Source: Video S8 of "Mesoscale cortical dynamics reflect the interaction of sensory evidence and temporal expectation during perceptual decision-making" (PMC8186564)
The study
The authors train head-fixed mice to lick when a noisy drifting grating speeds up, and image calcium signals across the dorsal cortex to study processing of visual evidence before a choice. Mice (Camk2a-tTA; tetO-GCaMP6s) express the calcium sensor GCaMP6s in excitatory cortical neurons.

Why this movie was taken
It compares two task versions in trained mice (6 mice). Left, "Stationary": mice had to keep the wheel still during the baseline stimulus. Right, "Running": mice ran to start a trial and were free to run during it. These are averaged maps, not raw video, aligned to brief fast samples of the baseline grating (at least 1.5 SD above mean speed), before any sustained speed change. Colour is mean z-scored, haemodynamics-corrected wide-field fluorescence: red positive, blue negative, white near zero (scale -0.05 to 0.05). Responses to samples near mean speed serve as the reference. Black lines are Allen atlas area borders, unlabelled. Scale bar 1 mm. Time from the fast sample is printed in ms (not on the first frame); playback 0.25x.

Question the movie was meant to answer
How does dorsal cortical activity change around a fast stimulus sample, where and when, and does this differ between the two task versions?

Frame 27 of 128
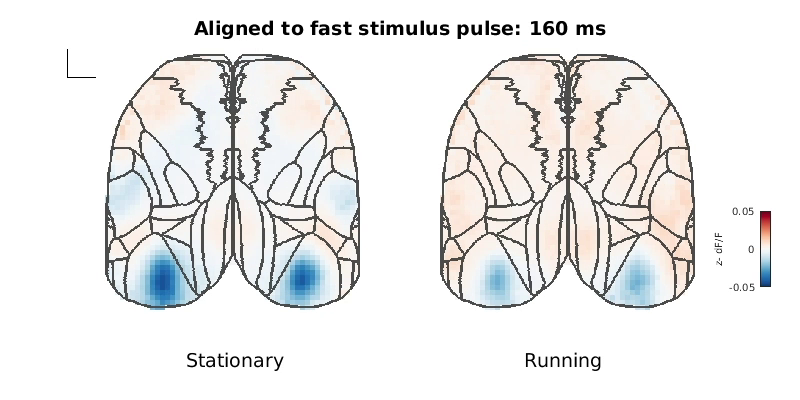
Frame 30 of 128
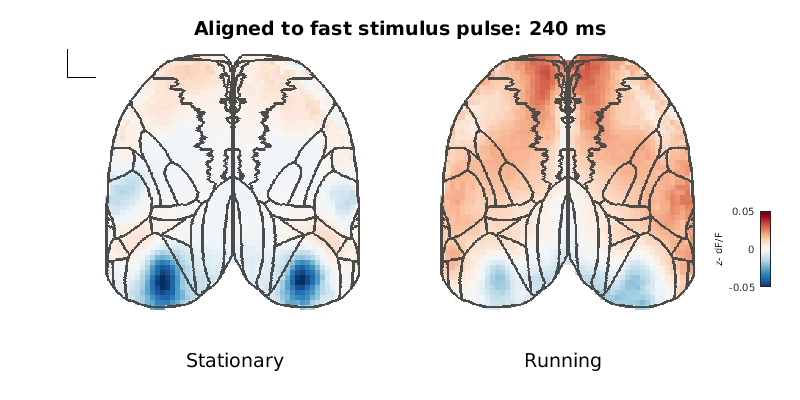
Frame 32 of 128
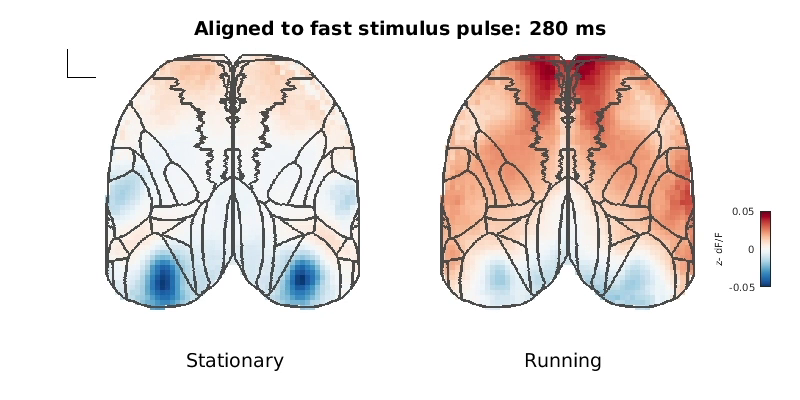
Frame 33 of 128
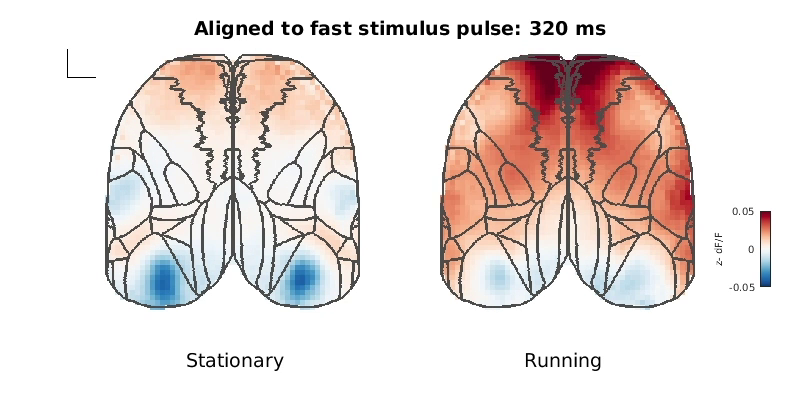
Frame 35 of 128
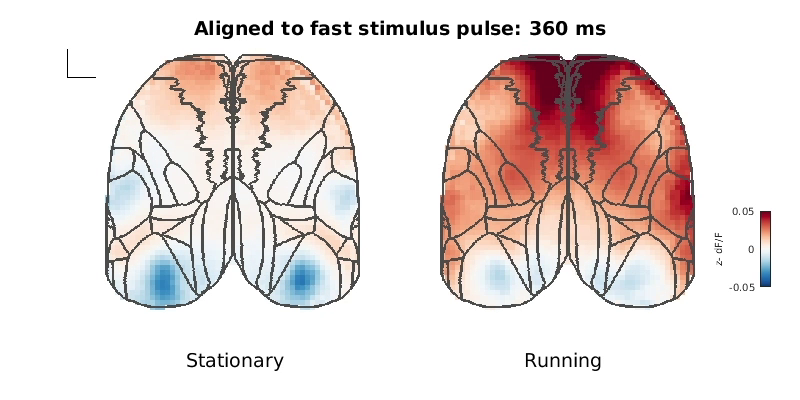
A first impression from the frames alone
The V1 dip is already shallower in running mice before the broad motor activation appears. Seen: at 120 ms both tasks show a focal V1 dip, already weaker in running mice, while their motor and somatosensory cortex is still near reference. The broad rise starts only around 160 ms. Inference: evoked movement or arousal spreading into V1 cannot easily explain the initial difference. More likely candidates are an ongoing state effect, such as locomotion changing V1 gain or speed preference, or a difference in training or stimulus history. Established: running is known to alter visual responses in V1. The notes treated the running offset as a general guess and did not use this timing argument.

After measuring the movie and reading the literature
V1 dip weaker early when mice may run
About a tenth of a second after a brief fast moment in a moving pattern, the averaged drop in visual-cortex activity is smaller in the running task, before other cortex lights up, but the paper's figures show the mice are already slowing by then, so timing alone cannot rule movement out.

What is missing comes first: no per-mouse traces, no split by running speed or evoked slowing, and one movie. The difference is seen; its cause is untested.

A brief fast sample of the grating lowers bulk fluorescence in central V1, which the authors relate to V1's preference for slow motion. The first reader noticed that in running sessions this dip is already shallower at 120 ms, before the rest of cortex brightens, and argued that evoked movement could not easily be the cause.

The observation holds in the averaged maps. The V1 core is -21.5 (stationary) and -13.5 (running) thousandths of z at 120 ms, lower in 2 of 2 hemispheres, and -33.1 and -16.6 at 160 ms. Running non-visual cortex is +1.2 at 120 ms, inside its pre-sample wander, and leaves it at +4.9 at 160 ms. The effect is smaller than it looks. Removing surround and time-zero values moves the ratio from 0.63 to about 0.80; removing the broad offset by hemisphere gives about 0.70 left and 0.90 right. At 80 ms there is no shallower change at all. The claim rests on one map, and becomes clear only at 160 ms, when the broad rise has begun.

The inference fails on a point the movie cannot show: quiet motor cortex does not mean a quiet mouse. Figure S1I shows wheel speed falling from about 50-70 ms after a fast sample, with a trough near 220 ms. This does not show that slowing shapes V1, since calcium lag is short of time and wheel smoothing is unknown. It does mean that the timing argument no longer excludes movement.

Simple state or history accounts also meet a test in the paper. Weaker V1 responsiveness, through gain, session-SD normalisation or less training, should shrink the response to slow samples too. Figure S10B shows it is not reduced: about 0.022 running against 0.017 stationary, with overlapping bands; Figure S1F agrees. By eye-read values, half the slow-minus-fast difference is about 80% of stationary, and a shared positive part appears only in running. An added movement- or locomotion-related signal on a largely intact speed response, possibly with modest gain loss, is my preferred inference at about even odds. Against it, the map looks scaled rather than offset (slope 0.70), and in PMC8655498 running enhanced V1 responses to stopped gratings without speed changes explaining them.

The source paper plots the difference (Figures S1G, S10A) and warns that running confounds these maps; only the early order is unremarked in the passages I read. Per-mouse traces split by prior speed and evoked slowing would decide. Interest is low.

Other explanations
1. Ongoing locomotor state changes V1 gain or speed preference (about 25%). For: running speed about 0.45 m/s at stimulus onset against about 0; larger V1 onset response in running; preserved map shape; equal change at 80 ms does not exclude it. Against: a simple gain fall should shrink the slow response and a simple rise should deepen the fast dip; neither is seen. A plain shift of preference to higher speeds should lower the slow response. State plus an added term is not excluded.
2. Training order (about 8%). For: mice first ran and were later required to be still; naive mice have a shallower dip than trained. Against: should reduce slow and fast together.
3. Normalisation by session SD (about 5%). For: each pixel is divided by its session SD, and running plausibly adds variance. Against: scaling is symmetric and the slow response is not smaller.
4. Broad offset or noise in the difference maps as the whole account at 120 ms (about 12%). For: the running panel drifts 2-3 units between frames, a +2.6 broad step falls between 80 and 120 ms, and the corrected right-hemisphere ratio is about 0.90. Against: a surround-subtracted gap remains (5.8 against a pre-sample range of -1.7 to +1.2) and grows by 160 ms.

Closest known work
Nearest: PMC8186564 (source, opened): the same data are plotted; what is left is only the remark on early order and its comparison with slow samples and wheel speed.
PMC8655498 (opened): V1 units respond to sudden stops of a grating not coupled to running; larger when running, preferring slow speeds, not explained by changes in running speed. Same: running enhances responses to slowed gratings. Differs: single units, full stops, no fast-sample dip. Its finding that speed changes did not explain responses counts against a purely movement-evoked reading here.
PMC11289260 (opened): locomotion makes V1 responses less transient and speed tuning earlier. Differs: dot fields, spikes, no brief pulses.
PMC8967903 (opened): running correlates positively with V1 activity, with varied sign in other visual areas. Differs: no pulse-aligned timing.
PMC12796763 (search extract only): locomotion enhances speed encoding in medial higher visual areas.
PMC11499283 (search extract only): brain-wide recordings in mice reporting changes in ambiguous visual input; not checked for running.

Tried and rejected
Repeated video frames as the cause of the ordering: rejected, duplicates stay within 40 ms steps. Colour clipping: rejected at 120 ms. Pure broad offset: not enough in pooled data, though it removes much of the right-hemisphere gap at 120 ms. Symmetric gain loss, session-SD scaling or weaker training as the sole cause: disfavoured because the slow response is not reduced. The claim that movement is too late: rejected, wheel speed is already falling. Limits: S1I and S10 values were read by eye (about 20-30 ms); samples last 50 ms, so one may start before the imaging frame called time 0.

